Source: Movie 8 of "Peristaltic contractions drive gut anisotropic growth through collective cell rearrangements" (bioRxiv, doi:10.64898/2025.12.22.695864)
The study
The authors culture pieces of the caecum, a paired straight tube off the chicken embryo gut, and use drugs and optogenetics to alter its contractions and test whether these affect how the organ grows.

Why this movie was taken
It tests the optogenetic method in the vehicle control, DMSO, with no contraction-blocking drug. The sample is a P2 fragment (second most proximal of eight pieces) from an E10 caecum electroporated with ChR2(D156C)-mCherry, a light-activated channel. Greyscale view from above through a stereomicroscope; brightness is not a reporter of activity. One panel. A title card shows three successive phases: no blue light (3 min), blue light every 120 s (three times), then every 30 s (six times). Each stimulus is a 2-s train of 100-ms, 470-nm pulses at 5 Hz. Images every 0.5 s. The label gives the phase; the printed clock, probably min:s, may restart between phases. No scale bar seen in the frames checked.

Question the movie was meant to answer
How does the fragment behave without blue light, and does its movement relate to the light pulses at either interval?

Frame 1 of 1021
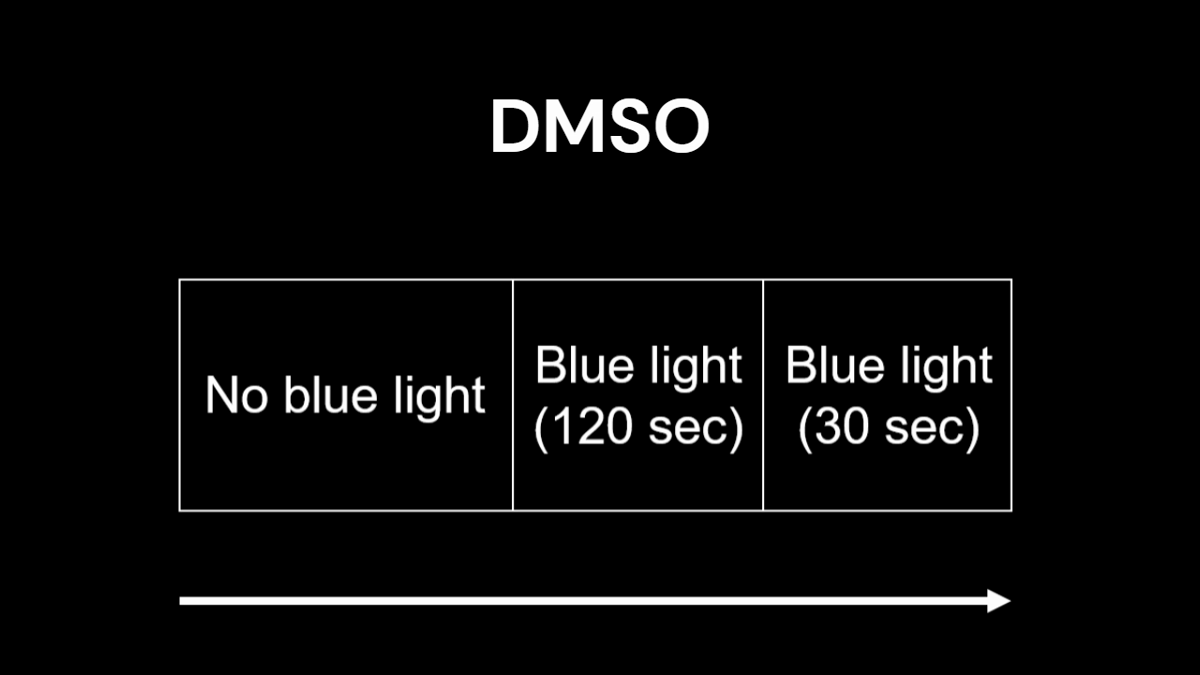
The caecum at E10 is a simple tube: an inner epithelium surrounded by mesenchyme and young smooth muscle, with enteric neurons and interstitial cells still maturing. In embryonic chick gut at about this age, contractions are known to be largely myogenic. Muscle cells depolarise, calcium enters mainly through L-type channels, and calmodulin and myosin light-chain kinase switch on actomyosin. Electrical coupling can pass this excitation along the wall, so a ring of muscle narrows the tube and then relaxes.

The experiment adds an external trigger. Blue light opens ChR2(D156C), a cation channel that closes unusually slowly, and should depolarise the cells that carry it. These are probably a mosaic of mesodermal cells, including muscle, which could recruit unlabelled neighbours through coupling. Because DMSO leaves contractility intact, the fragment may also beat by itself. The no-light phase therefore supplies the baseline against which light-timed contractions must be judged, and the 30-s interval asks whether the muscle can recover and respond again sooner than at 120 s.

The fragment's state is not yet known: this frame shows only the DMSO title and the order of the three phases, with no tissue in view, so neither rest nor spontaneous activity can be inferred.

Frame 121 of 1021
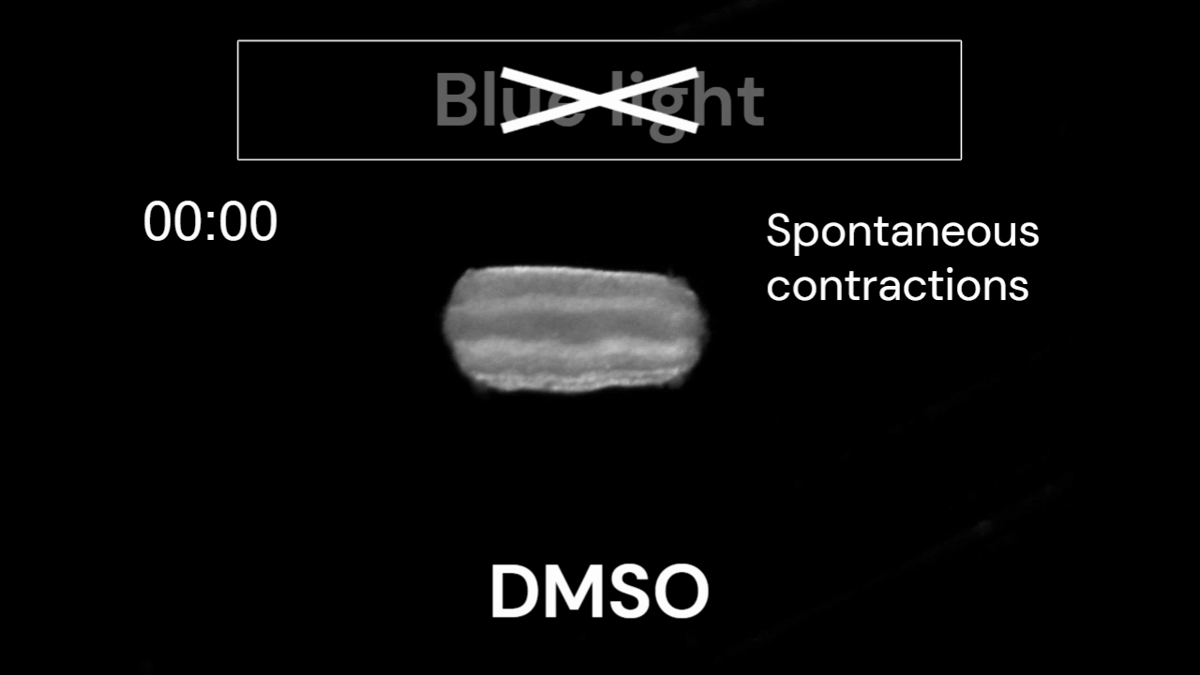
The P2 fragment enters its baseline phase as an intact short tube that is probably already contracting weakly at one place. Just past the middle, the inner pale band and the margin beside it bend slightly toward the core, as a shallow ring of shortened muscle would make them do. Elsewhere the long sides run almost parallel and the pale bands follow the tube's length. These bands probably mark tissue layers seen through the wall, with the darker strip between them likely the epithelium-lined core, though reflected light alone cannot assign them. The ends taper and are rounded, perhaps because the outer tissue pulled in over the cut faces.

With blue light off, ChR2 should stay closed, so any beating from here must come from the tissue's own excitability, probably pacemaking within the muscle or interstitial cells. The authors label this phase "spontaneous contractions", but this single image, at 00:00, cannot show movement. Because a bend is already present, it is not a secure resting shape.

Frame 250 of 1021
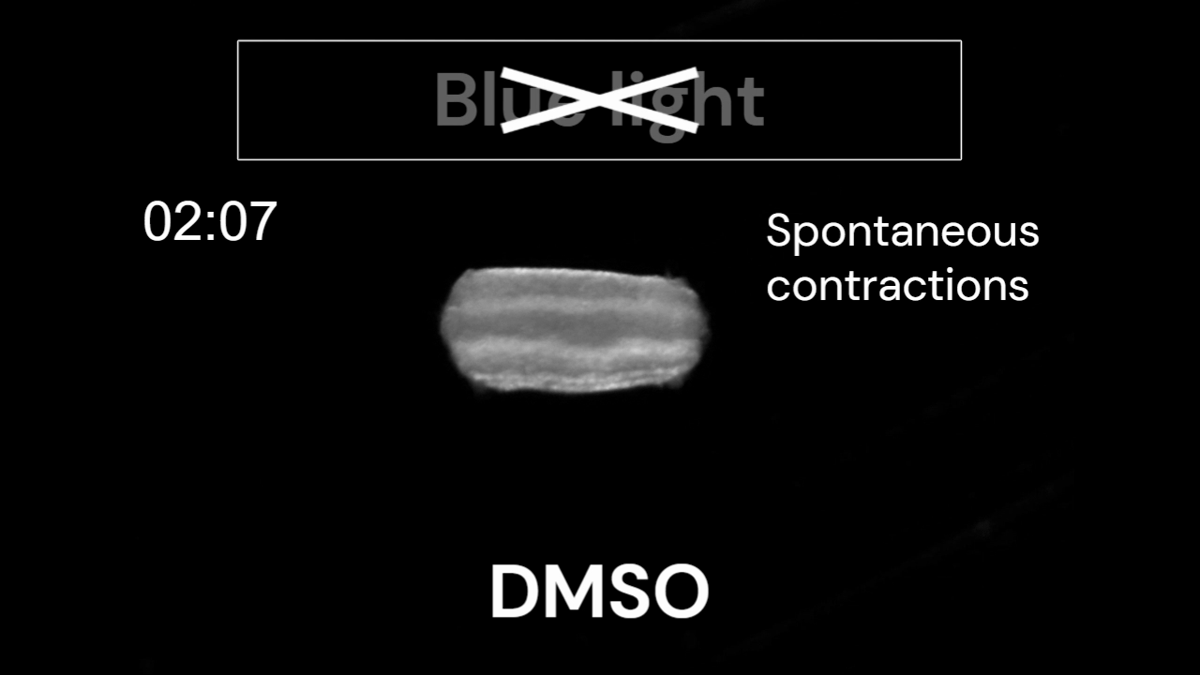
The fragment's wall is already peristaltic without blue light: its muscle sends shallow ring constrictions along the tube, one after another and all in the same direction. The bend seen at 00:00 was one of them, and it reaches the far end by about 00:27. A second starts at the opposite end near 00:25 and crosses by about 01:05. A third starts near 01:30, passes just beyond the middle at 01:47 and fades toward the far end by about 02:00. By 02:07 a fourth has appeared near the starting end. Each narrows the tube locally by about 3–5% and takes roughly 30–40 s to cross, while whole-tube length varies by only about 4%.

With ChR2 unstimulated, pacemaking near one end probably starts each wave, and coupling carries depolarisation, calcium entry and shortening from cell to cell; behind the ring the muscle relaxes as calcium is cleared. Propagating contractions are known in the chick caecum from E9, and peristalsis at that age persists when nerve sodium channels are blocked (PMC5319669). The movie does not mark which end is proximal. Light-evoked responses must stand out from this background by their timing or by their form.

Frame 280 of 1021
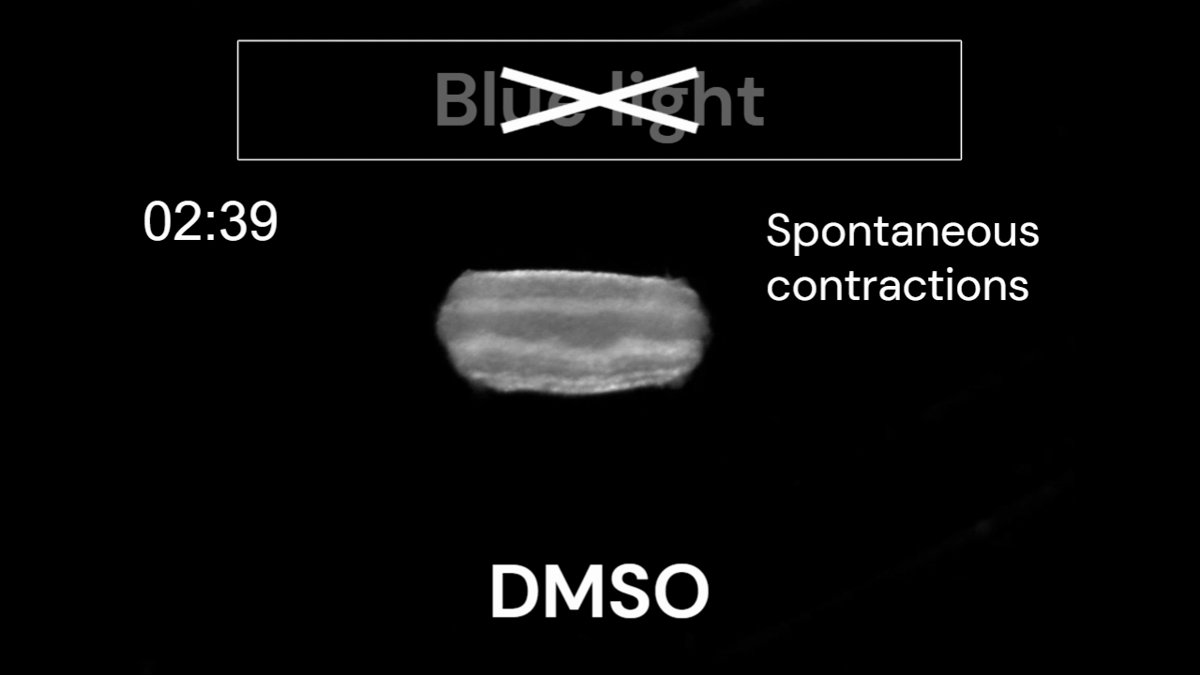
The fourth contraction wave travels along the fragment with ChR2 unstimulated, and a fifth starts behind it, so the muscle near the starting end has recovered within about half a minute. The ring moves from near that end at 02:07 to just beyond the middle at 02:27, where the inner band bends sharply toward the core, and approaches the far end by 02:39. At about 02:36 the wall begins to narrow again where the waves start.

The outward bow of the band at 02:39 lies between these two rings. It is therefore probably relaxed wall, bulged by tissue or contents pushed from both sides, and not a contraction site of its own. The tube lengthens by about 2% over the interval, as expected when circular muscle squeezes it in two places at once.

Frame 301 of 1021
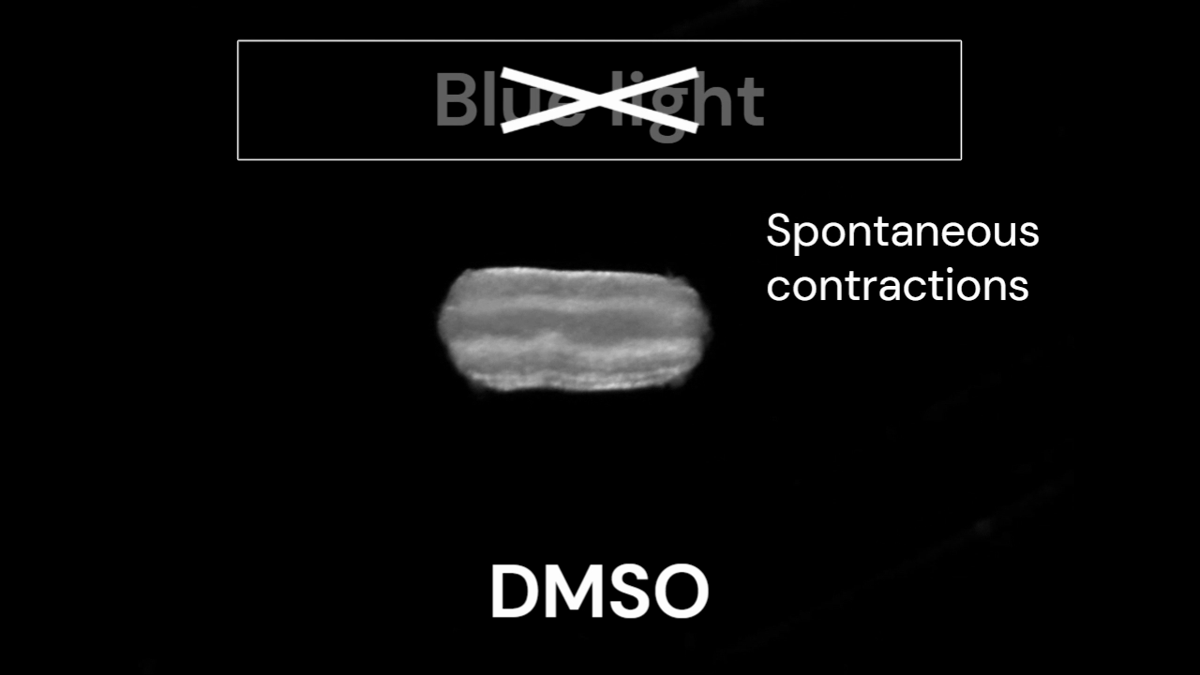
The fragment's fifth contraction wave moves from the starting end to just past the middle as the fourth leaves the far end, still without blue light. The band that bowed outward at 02:39 runs nearly straight as the new ring approaches. It then bends sharply toward the core when the ring arrives there, with the outer margin drawn in.

The sharp bends at 01:47, 02:27 and now are the same stage of successive waves passing one place, so they mark the wave's passage and not a favoured site of excitation; a local difference in wall shape may make the bend look stronger there. At any one place the waves have come about 30–55 s apart, a spacing probably set by the pacemaker together with membrane recovery and calcium clearance.

If the missing clock kept its pace, this is about 03:00, and a wave is caught part-way along the tube. The spacing is close to the later 30-s stimulus interval, so timing alone could mislead; a light response should also be recognisable if it does not travel slowly from end to end.

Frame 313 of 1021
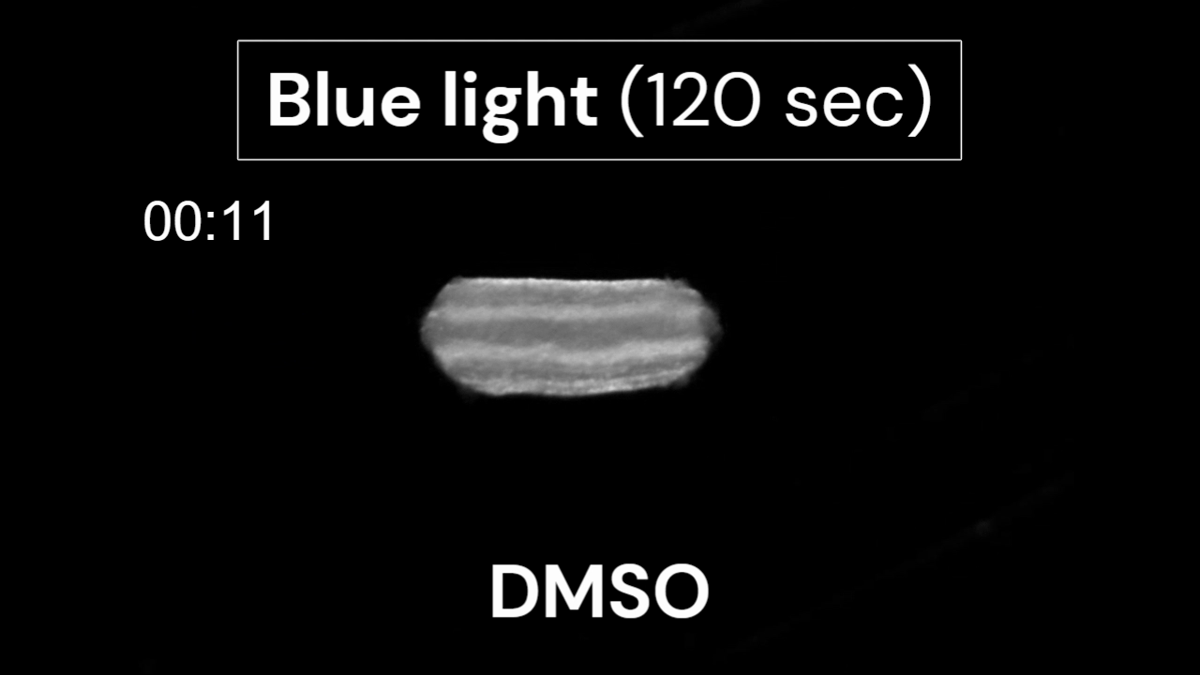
The fragment's muscle now contracts along the whole tube at once, within seconds of the first light label, instead of as a ring creeping from end to end. By 00:03 the tube is about 15% longer than just before and 6–7% narrower, and every region along it has narrowed. Lengthening with narrowing fits circular muscle squeezing a tube of nearly constant volume; longitudinal contraction would shorten it.

Probably ChR2(D156C) depolarised scattered carrier cells all along the wall, coupling joined them, and L-type calcium entry drove actomyosin together. Contraction is longest at 00:03, then relaxation begins at once and is steady, leaving about 10% extra length at 00:11. This decay may reflect calcium clearance, slow channel closure, or both; the light label outlasts the stated 2-s train, so it does not mark exact exposure.

A spontaneous wave was part-way along the tube when the light came, and its bend is still visible at 00:01. Such a wave needs 30–40 s to cross and lengthens the tube only slightly, so it cannot explain a squeeze of the whole tube within 3 s. The next two trains will test the link.

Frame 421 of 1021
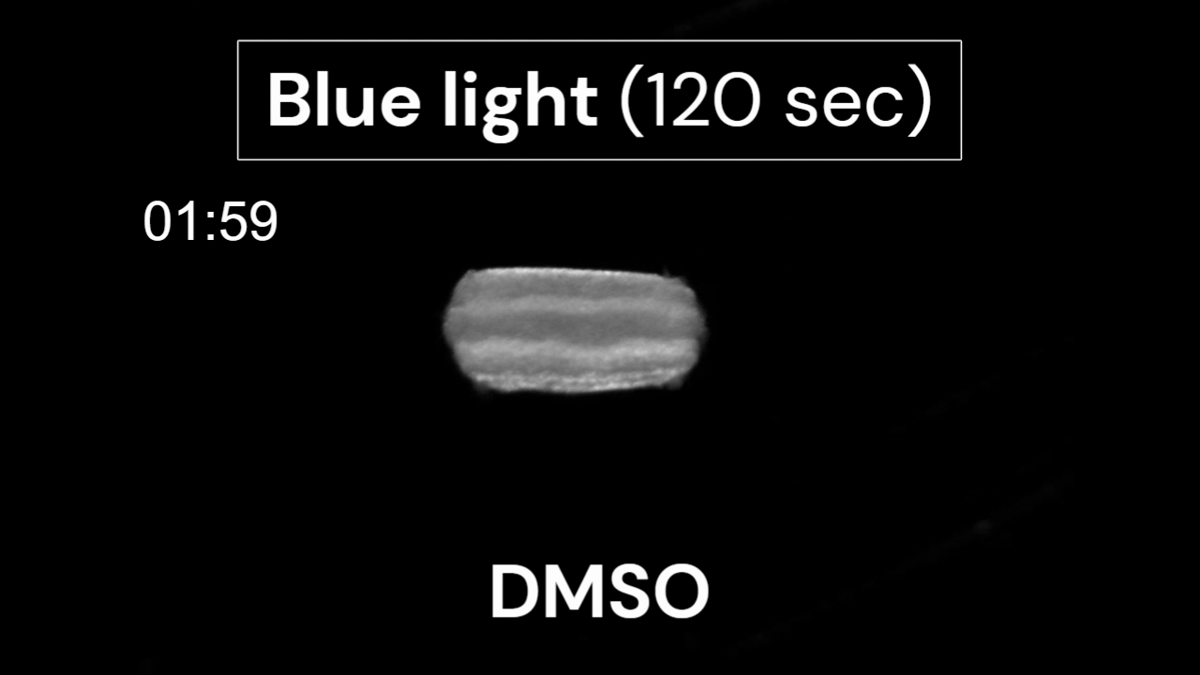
The fragment's muscle relaxes fully over this interval, so the lengthening after the first light train was a reversible contraction and not a lasting change of form. From 00:11 to 01:59 the tube shortens by about 12% and widens by about 6%, ending about 3% shorter than just before the light, when a wave was squeezing it. More than half of the shortening is over by 00:29, most of the rest by about 01:05, and little changes after that.

The fast part probably reflects calcium clearance and myosin dephosphorylation, and the tail residual tone or elastic recoil. ChR2(D156C) stays open long after light, with a reported time constant near 76 s (PMC10245550), so some current may persist while the muscle relaxes anyway, for example because L-type channels inactivate.

The spontaneous waves have stopped. None crosses the tube in the interval, where their earlier spacing predicts at least one or two, and a wave would be in view for half a minute. Lingering ChR2 current could hold pacemaking down, or the large contraction could have reset it. The muscle is recovered and quiet as the second train falls due near 02:00, a cleaner test than the first.

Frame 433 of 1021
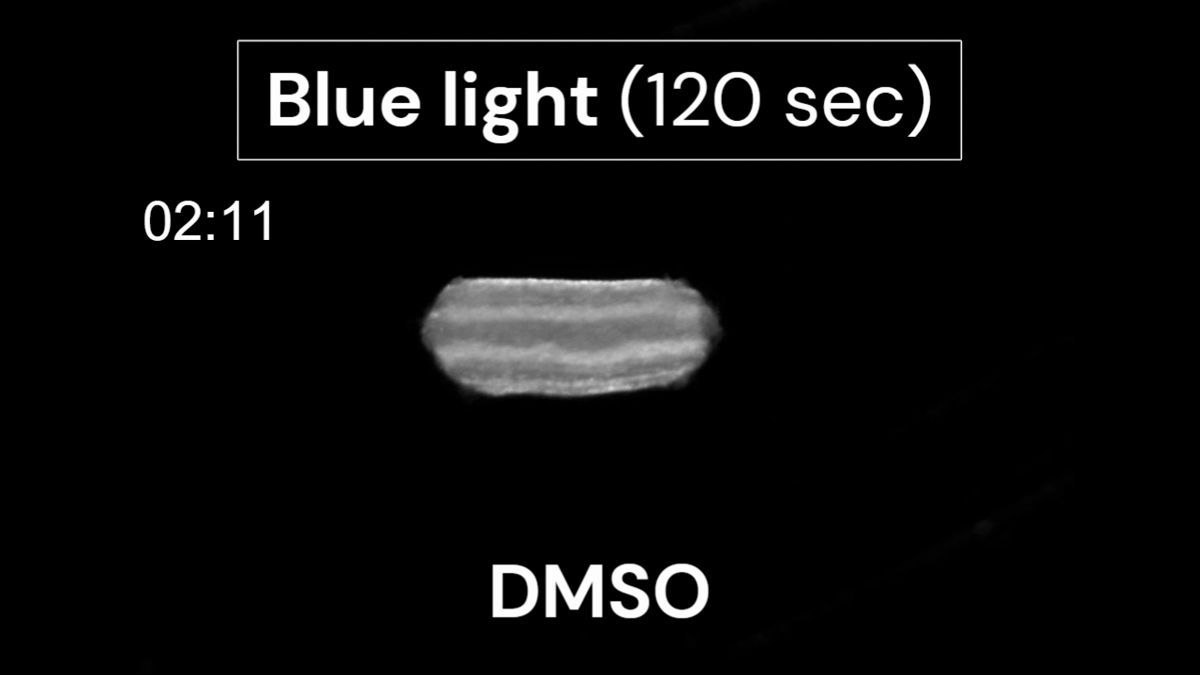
The fragment's muscle again contracts along most of the tube just after a light train, this time from a quiet, relaxed state. That makes a coincident spontaneous beat much less likely than in the first trial and strengthens the case that ChR2(D156C) triggers the response. The tube is about 9% longer at 02:01 and nearly 20% longer at 02:03, narrowing by roughly 7%, so excitation probably recruits coupled muscle across the wall within a few seconds.

A darker tip of the core also pushes out beyond the outer tissue at one end. This supports circular muscle squeezing the tube and driving the inner tissue or contents along its axis.

Relaxation begins slowly from about 02:05, and at 02:11 the tube is still about 14% longer than at rest, much as at 00:11. The similar state at the same delay suggests that 120 s lets excitability and contractile force recover substantially. Two responses to two trains show repeatability, but cannot show whether muscle or another carrier cell is excited first.

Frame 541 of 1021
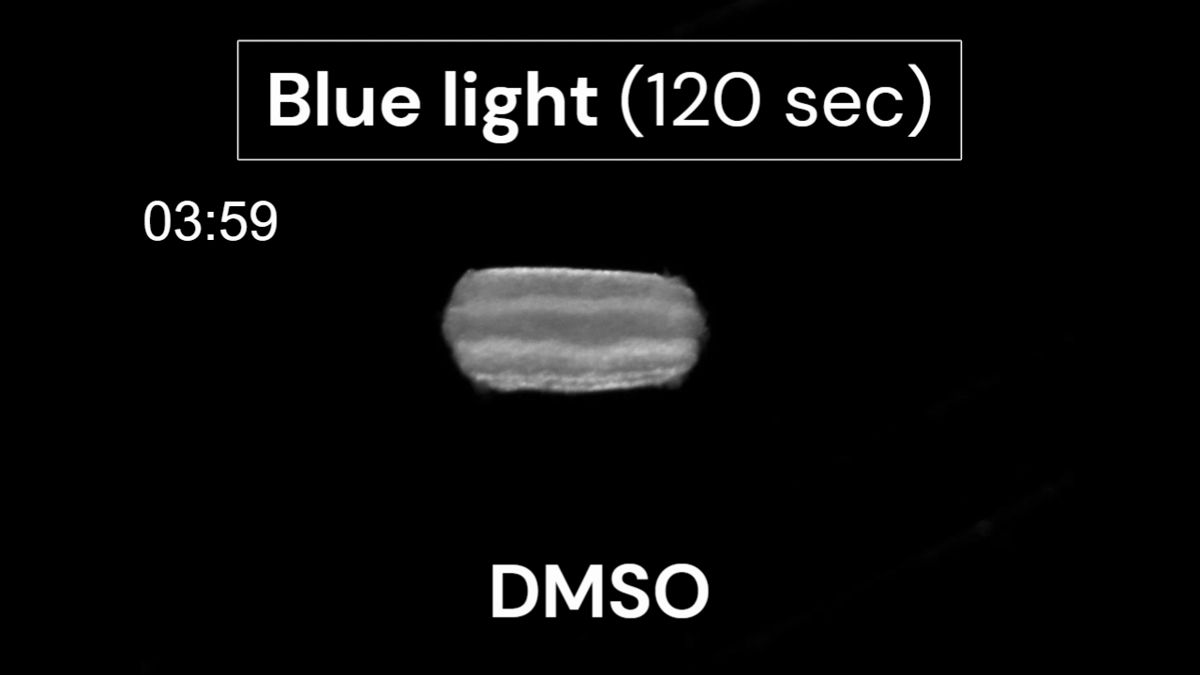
The fragment's muscle relaxes after the second light train along nearly the same course as after the first, so the wall goes through a repeatable cycle of contraction and recovery without lasting shape change. From 02:11 to 03:59 the tube shortens by about 12% and widens by about 6%, returning to within roughly 1% of its length just before the second train. More than half of this is done by 02:29, most by 02:47, and only a slow creep follows. The core tip at the end also draws back, as expected when circular squeeze eases. The fast part again fits calcium clearance and myosin dephosphorylation, the slow part residual tone or elastic recoil.

The inner bands keep a steady curve, including a fixed outward dip, and no ring constriction travels along the tube. A second full interval without waves makes suppression of spontaneous peristalsis a firm observation, although its cause is not: lingering ChR2(D156C) current may inactivate pacemaking. The muscle is again relaxed as the third train falls due.

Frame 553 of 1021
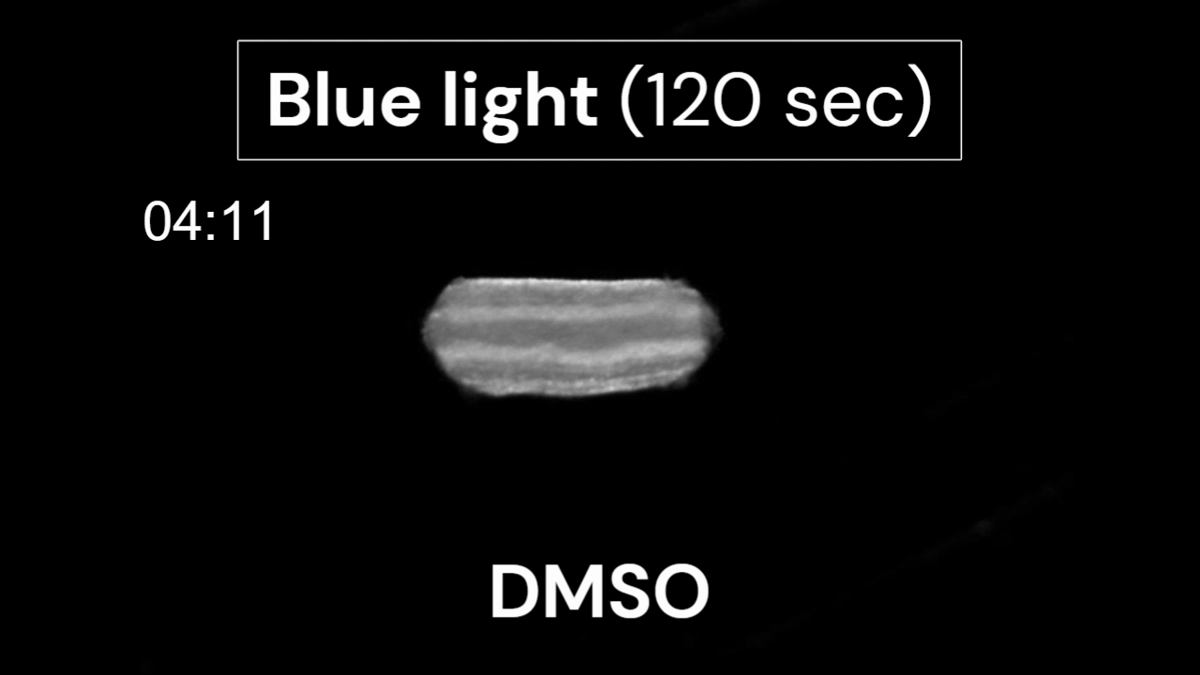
The fragment's muscle contracts along the whole tube for a third time, again starting from a relaxed state just as a light train is due. The tube is about 8% longer by 04:01 and nearly 19% longer by 04:03. It narrows by about 8%, and the darker core tip again pushes out at one end. For a roughly round tube, that narrowing offsets the added length almost exactly, as expected when circular muscle squeezes a constant volume.

Relaxation is steady from 04:05, and the tube is still about 13% longer at 04:11. The matching size and timing show no fatigue at 120 s, so channels, calcium stores and myosin probably recover enough between trains. Three responses in three trials, after two waits without any wave, make chance beats very unlikely. This fragment alone cannot exclude a direct effect of light or heat. In the study's ChR2-free fragments kept still with the drug Ani9, however, similar trains produce no movement, so the channel is the likely trigger.

Earlier cycles were about 70% relaxed 30 s after the train, so 30-s trains should reach muscle that is mostly relaxed but still slightly contracted.

